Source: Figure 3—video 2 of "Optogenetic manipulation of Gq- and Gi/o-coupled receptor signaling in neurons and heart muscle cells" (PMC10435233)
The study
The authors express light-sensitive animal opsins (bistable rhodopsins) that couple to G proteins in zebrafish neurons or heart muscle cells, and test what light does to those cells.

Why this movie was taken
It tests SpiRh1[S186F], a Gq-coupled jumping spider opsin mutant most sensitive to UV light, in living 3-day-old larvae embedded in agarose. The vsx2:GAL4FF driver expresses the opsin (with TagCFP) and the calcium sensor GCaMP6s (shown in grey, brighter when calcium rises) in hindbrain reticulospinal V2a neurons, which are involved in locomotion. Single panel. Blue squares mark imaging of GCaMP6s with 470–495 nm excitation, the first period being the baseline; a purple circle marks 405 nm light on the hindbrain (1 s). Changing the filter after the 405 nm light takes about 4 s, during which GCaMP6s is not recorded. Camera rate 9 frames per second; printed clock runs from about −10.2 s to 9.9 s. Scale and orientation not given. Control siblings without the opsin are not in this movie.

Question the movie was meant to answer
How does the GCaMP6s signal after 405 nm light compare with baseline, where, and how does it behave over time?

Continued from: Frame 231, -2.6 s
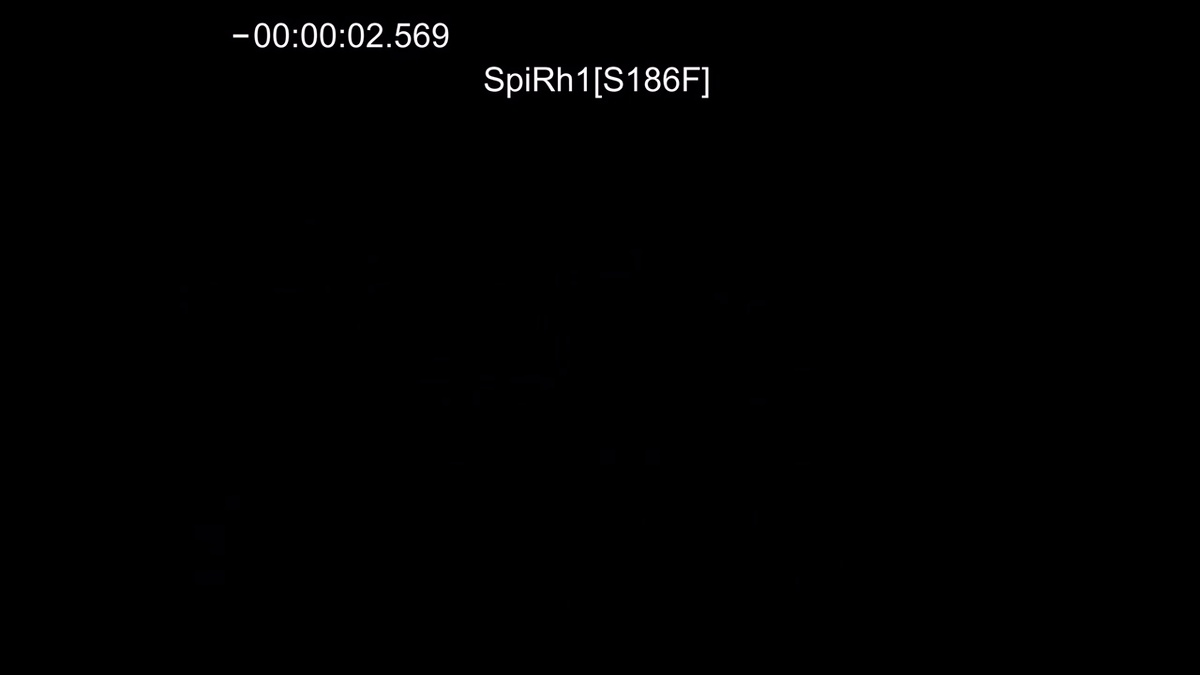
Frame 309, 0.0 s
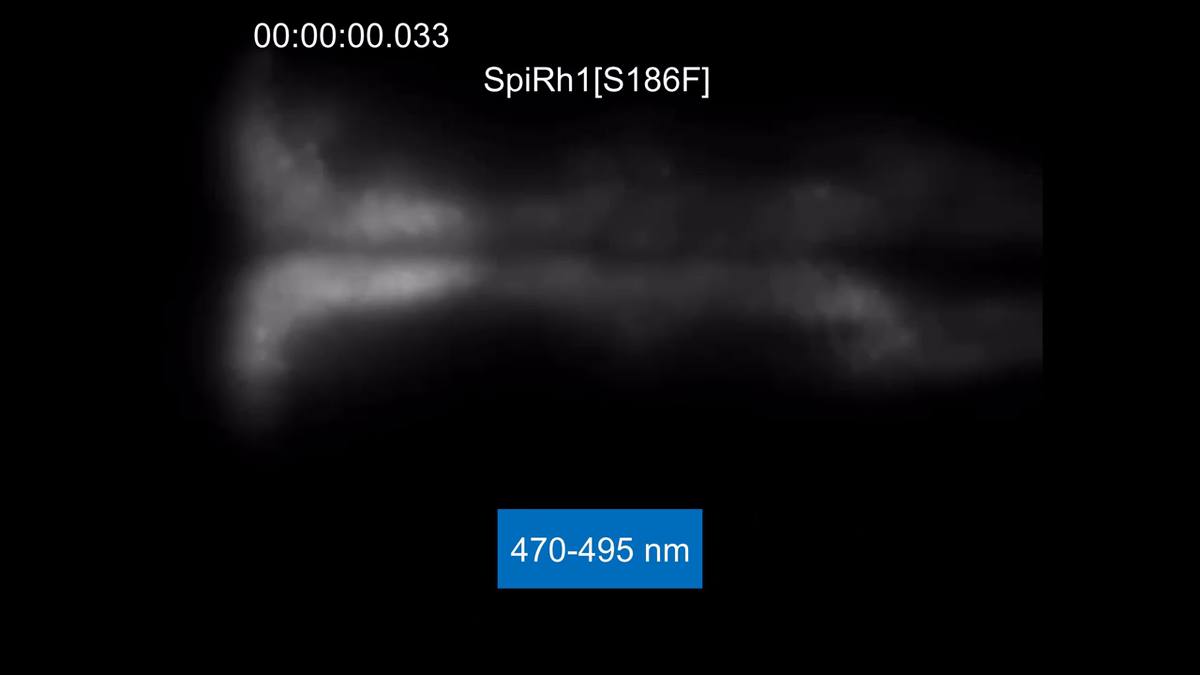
The V2a neurons are readable again because the 470–495 nm light is back, about 4.4 s after the 405 nm marker appeared, and they probably already hold more calcium than at the end of baseline. After allowing for a shift in position, GCaMP6s is about a quarter to a third brighter in the hindbrain cluster on both sides, about 60% brighter where one cluster meets its lateral arm, and brighter at the far end of the columns, while the middle of the columns is about unchanged. Their return reflects renewed excitation, so zero on the clock marks the restart of imaging and not the moment calcium rose. Recovery of GCaMP6s from a reversible dark state could add to the gain, but would not by itself make it this uneven.

One side is now clearly brighter, although the two clusters were nearly equal in baseline, so unequal expression alone does not explain it; unequal activity, tilt or depth could. A distal patch and flank that baseline did not show clearly are also visible. The whole tissue sits displaced tailward by roughly an eighth of the cluster's length, so the larva has moved, and a changed focal plane could contribute to these differences. Movement in the gap would fit V2a-driven tail beating, but none of it was imaged.

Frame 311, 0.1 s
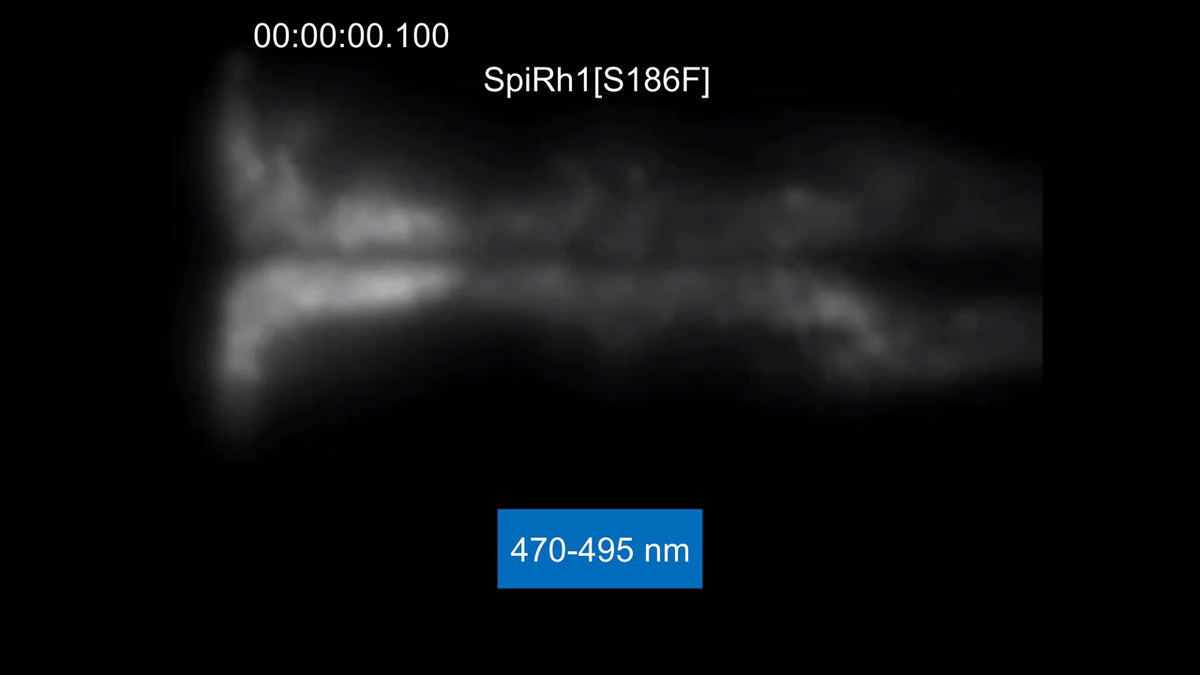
The larva is moving: the hindbrain cluster, both columns, the lateral arms and the distal patch all swing headward together within about 0.07 s, back to nearly the position they held in baseline. Imaging therefore seems to have resumed during a movement that had pulled the tissue tailward. A shift shared by every structure is displacement, not calcium spreading through the V2a neurons. A tail contraction could cause it, and hindbrain V2a activity is known to drive swimming, so SpiRh1[S186F] signalling is a possible source; a startle to returning light, spontaneous movement or a mechanical jolt could do the same, and the tail is not in view.

With the tissue back in place, GCaMP6s is clearly above the end of baseline at both ends, by about a third to a half in the hindbrain cluster and about twofold, as displayed, in the far columns. The change from the previous frame is uneven, almost nothing in parts of the arms but up to about 30% distally, so fuller illumination alone does not explain it. Refocusing as the tissue moved, or calcium rising with the movement, could both contribute. In the study's larva carrying the parent opsin SpiRh1, abrupt displacements like this coincide with steps up in GCaMP6s.

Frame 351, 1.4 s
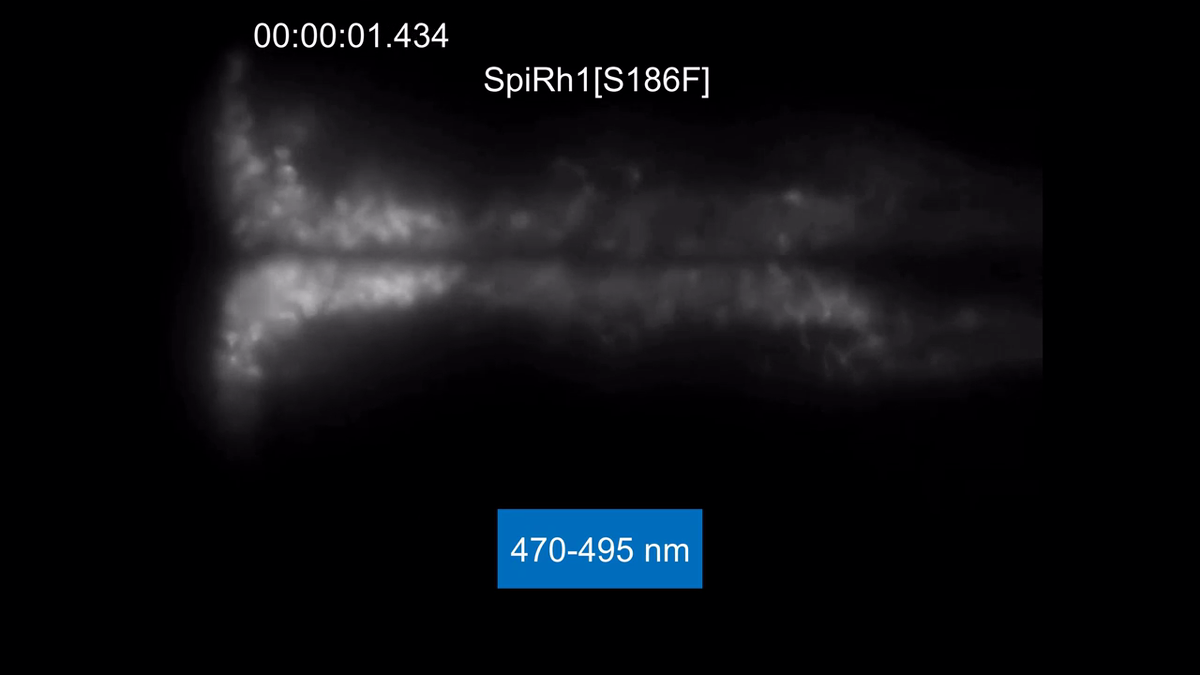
The hindbrain V2a neurons begin to raise their calcium during this 1.3 s, while the distal columns lose theirs. GCaMP6s in the far columns falls by about a quarter to a third as displayed, fastest in the first half second. That is far more than the few per cent lost there during two seconds of baseline under the same light, so bleaching is a poor explanation. A decay like this would suit calcium being cleared after a burst of V2a activity that accompanied the movement around 0.1 s or happened in the unseen gap, although loss of focus cannot be fully excluded.

In the hindbrain, the cluster first dips slightly and then recovers. From about 0.8–1.0 s, GCaMP6s climbs where the cluster meets the lateral arm, by about 10% on the brighter side and 7% on the other by 1.4 s. The tissue stays in place, so this is probably the start of a slow calcium rise, now more than 5 s after the 405 nm marker. Continued Gq and IP3 signalling from the stable photoproduct would fit, as would activity building up among connected neurons.

The bright spots and strands emerging by 0.3 s, probably somata and neurites, reflect image coding settling again.

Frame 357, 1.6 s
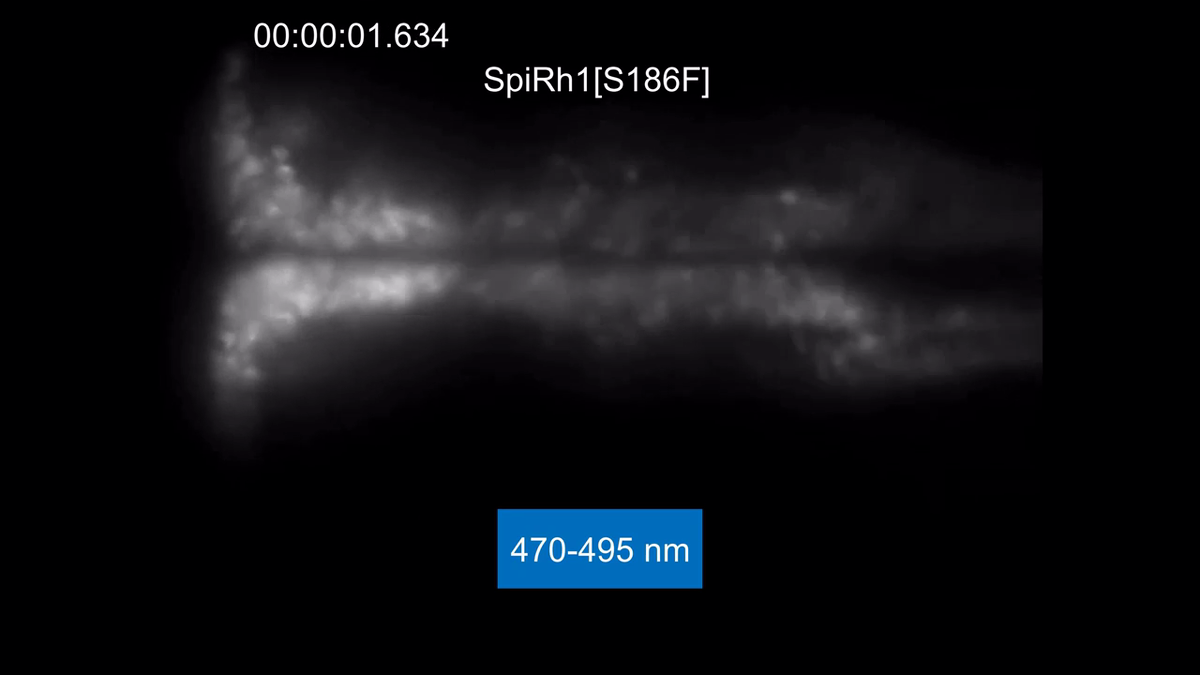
The larva probably twitches again, and the V2a neurons brighten with it along their whole length. At about 1.5 s the columns blur for one camera exposure and shift slightly tailward, and by 1.6 s the detail is back with the tissue settled slightly headward of where it was. This is a smaller version of the movement at 0.1 s, and the blur is largest distally, as a trunk or tail contraction pulling on agarose-held tissue would give.

GCaMP6s steps up in the same 0.2 s: by about 10% where the cluster meets the arms, by 10–15% in the middle and distal patches, and by about 15% and 30% in the far columns of the two sides. The gain in the far columns is already present in the blurred exposure, when the arms had not yet brightened, so it is not simply stronger illumination. Refocusing could supply part of it. A burst of V2a firing that moved the tail would explain both movement and brightening, and in the study's SpiRh1 larva, jolts and GCaMP6s steps occur together in the same way. Whether continuing SpiRh1[S186F] signalling triggered this burst or it was spontaneous cannot be told from one event.

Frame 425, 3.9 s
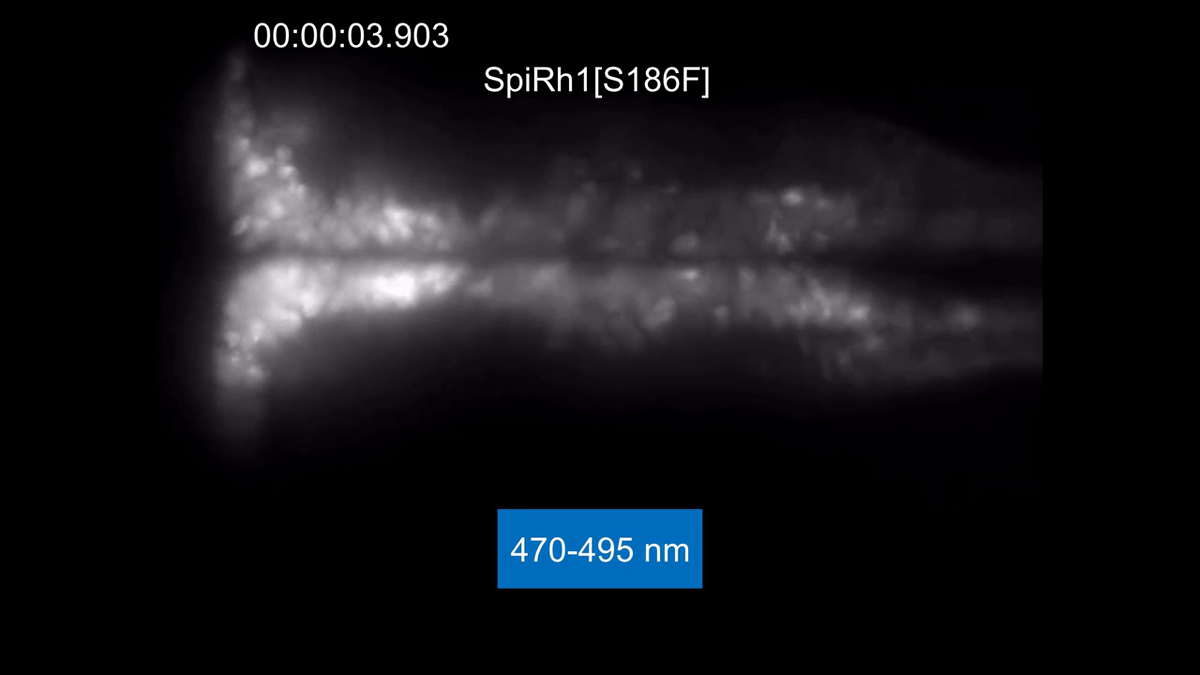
The V2a neurons keep raising their calcium, now along the full visible length of the columns. From 1.6 to 3.9 s, GCaMP6s climbs smoothly by about 25–40% in the hindbrain cluster, lateral arms and middle columns on both sides, and by about 20–30% in the distal patches and far columns; only a small strip of the distal flank fades. Discrete spots, probably somata, strengthen in the middle and distal columns as well as in the cluster. Light scattered from the hindbrain could not make such spots, although sharper image detail may exaggerate some of them.

The same imaging light produced a decline during baseline, and the tissue drifts only very slightly here, so neither illumination nor refocusing explains the climb well. The rise fits SpiRh1[S186F] still signalling some 8 s after the 405 nm marker, through IP3-driven release or Gq-dependent depolarization. Because the 405 nm light was aimed at the hindbrain, the distal gain probably comes from descending V2a axons or from excitation passing to more caudal neurons, unless stray 405 nm light reached those cells. Spontaneous activity or slow GCaMP6s photochemistry remains possible without opsin-free siblings. The core of the brighter cluster begins to reach the display's maximum after about 3 s.

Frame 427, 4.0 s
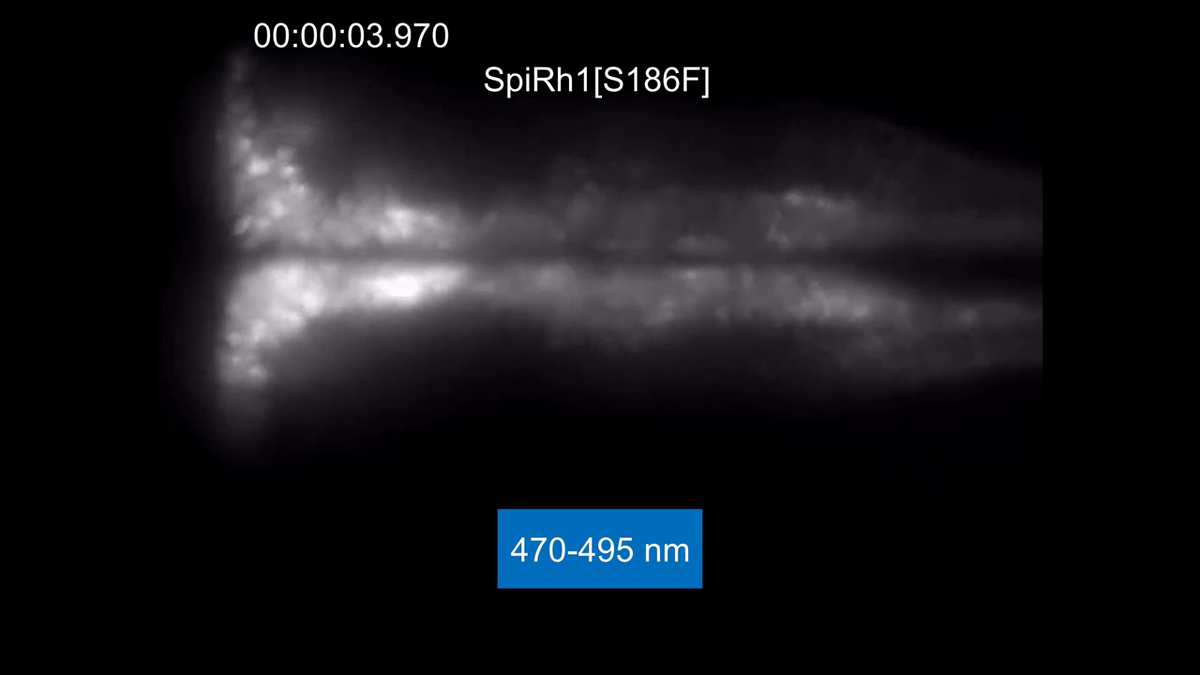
The larva probably begins another twitch, and the caudal V2a neurons or axons brighten with it. Over this 0.07 s step to a new camera frame, the small, probably somatic spots along the columns blur together and the tissue shifts slightly tailward, as it did at 1.5 s. GCaMP6s in the far columns steps up by about 11% on both sides and in the distal patches by about 5%, while the lateral arms and their junctions with the cluster hold steady or dip by 1–2%. The individual spots look dimmer only because their light is spread out.

A gain at the caudal end without one at the head end is not what stronger illumination would give. It fits a burst of V2a activity passing down the columns as the tail contracts, although out-of-plane movement could also bring caudal cells into better view. The hindbrain cluster and arms keep their elevated GCaMP6s signal, so the slow rise there still stands and fits continuing SpiRh1[S186F] signalling.

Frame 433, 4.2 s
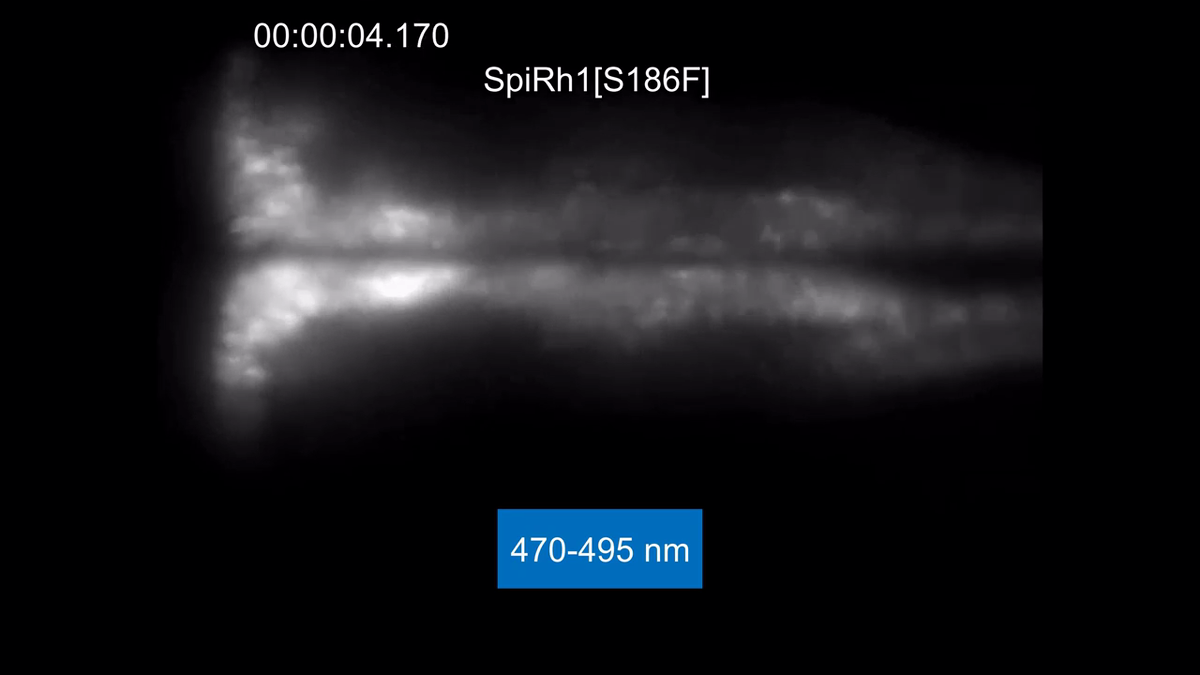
The twitch probably continues, and the V2a signal steps up further. At about 4.1 s the tissue swings headward, most at the distal end, and the spots in the columns, cluster and lateral arms smear, which fits motion blur; the image then stays unchanged to 4.2 s. Broad regional GCaMP6s, which blurring does not remove, rises again: by about 13–17% in the far columns, about 5% in the brighter-side distal patch, and 4–5% in the lateral arms and at their junctions with the cluster.

The head end now takes part as well as the caudal end, so the event looks like a column-wide burst of V2a activity accompanying a tail movement. Such a burst could be driven by continuing SpiRh1[S186F] signalling in the hindbrain, but a spontaneous swim attempt would look the same, and movement through the focal plane could contribute until the tissue is still. The core of the brighter cluster is at the display's maximum, so any further rise there is hidden.

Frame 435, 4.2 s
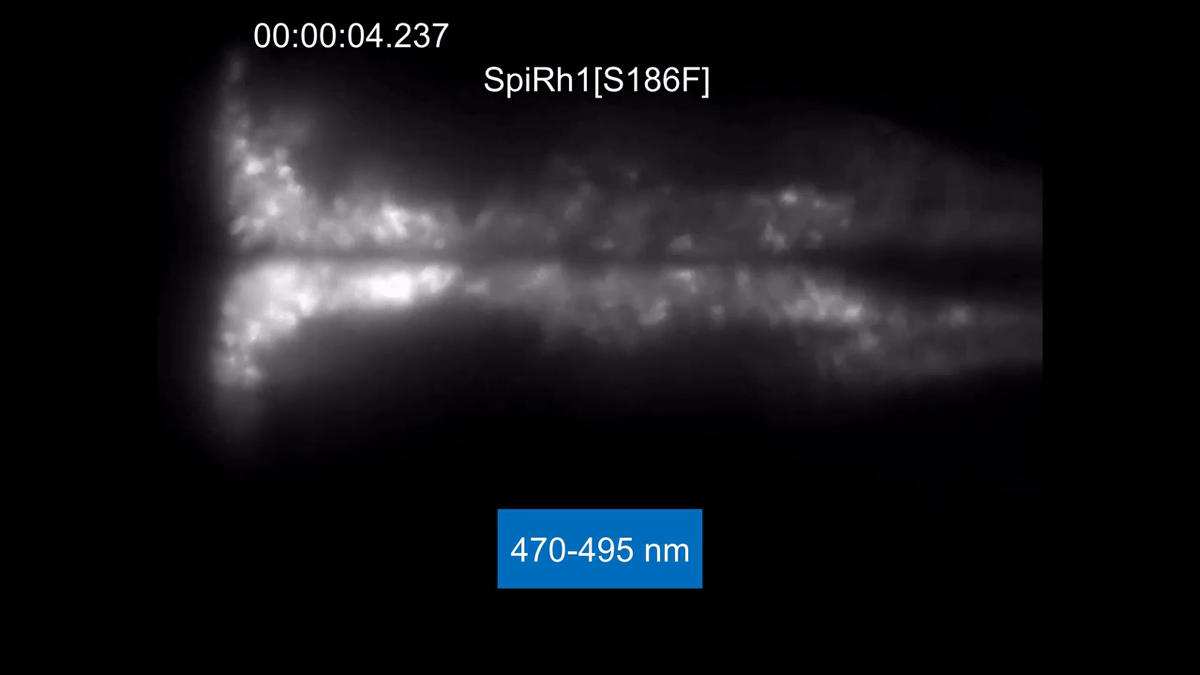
The larva comes to rest and its V2a neurons hold the gain made during the twitch. The small, probably somatic spots in the hindbrain cluster, lateral arms and distal patches regain contrast together as the tissue stops moving, so their return is restored sharpness and not neurons switching on in unison. The tissue settles a little headward of where it was at 3.9 s.

Broad GCaMP6s in the arms and at their junctions with the cluster rises another 4–7%, while the far columns and distal patches change by only a few per cent. With the tissue nearly still and in focus again, the far columns remain 20–25% above their level just before the twitch, and the distal patches, middle columns, arms and junctions about 5–10% above theirs. That persistence makes a real calcium step more likely than blur, though a small change of focal plane is still possible. GCaMP6s is slow to dim, so the caudal gain should now decay over seconds if it came from a brief burst.

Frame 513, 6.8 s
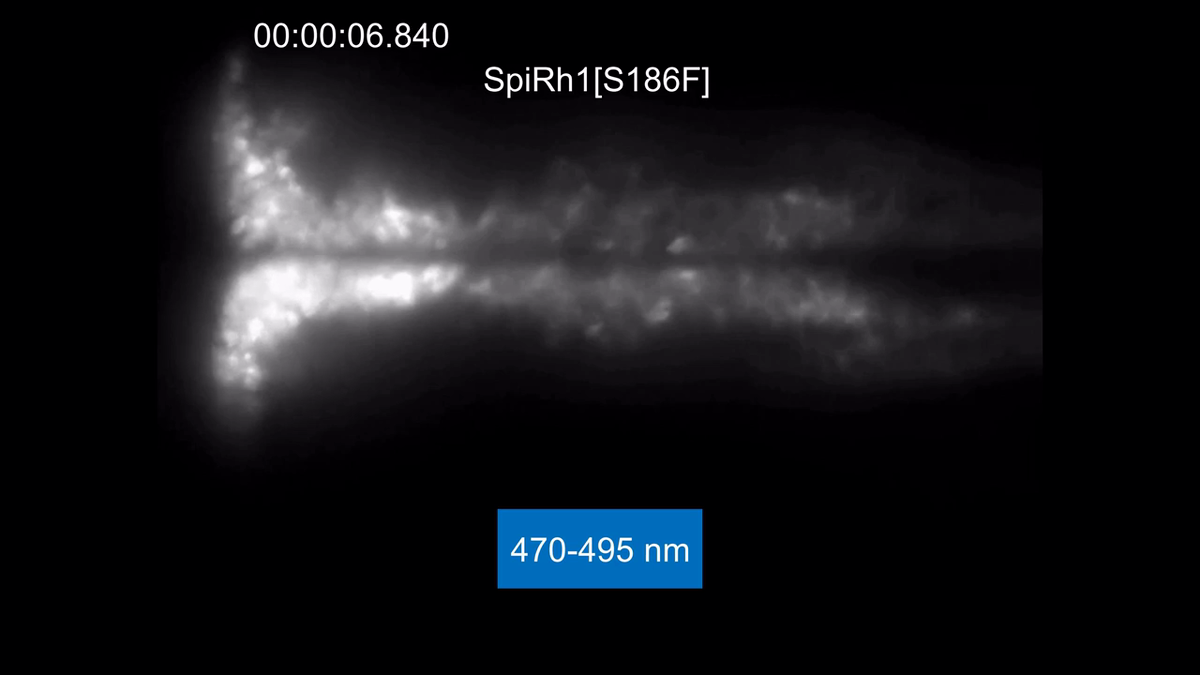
The V2a population now splits: the hindbrain keeps raising its calcium, about 11 s after the 405 nm marker, while the caudal columns clear theirs. GCaMP6s climbs a further 15–25% in the lateral arms and about 15% at their junctions with the cluster; the cluster on the less bright side gains about 5% and flattens by about 6 s, and on the brighter side near-maximal areas widen and hide part of the rise. Over the same seconds the distal patches lose about 15–25% and the far columns about 40%, along both sides and with the tissue still.

The caudal loss is many times the few per cent seen there during two seconds of baseline, so bleaching cannot be the main cause. Its course over a second or two suits GCaMP6s decaying after the burst at 4.0–4.2 s, so the caudal columns were recruited briefly rather than not at all. A few cells near the midline of the middle columns stay bright or brighten against this trend.

The continuing hindbrain climb fits SpiRh1[S186F] photoproduct still driving Gq where the 405 nm light was aimed, with calcium release or entry outpacing the pumps. Brighter illumination would not raise one end and dim the other; a slow focal tilt could contribute a little.

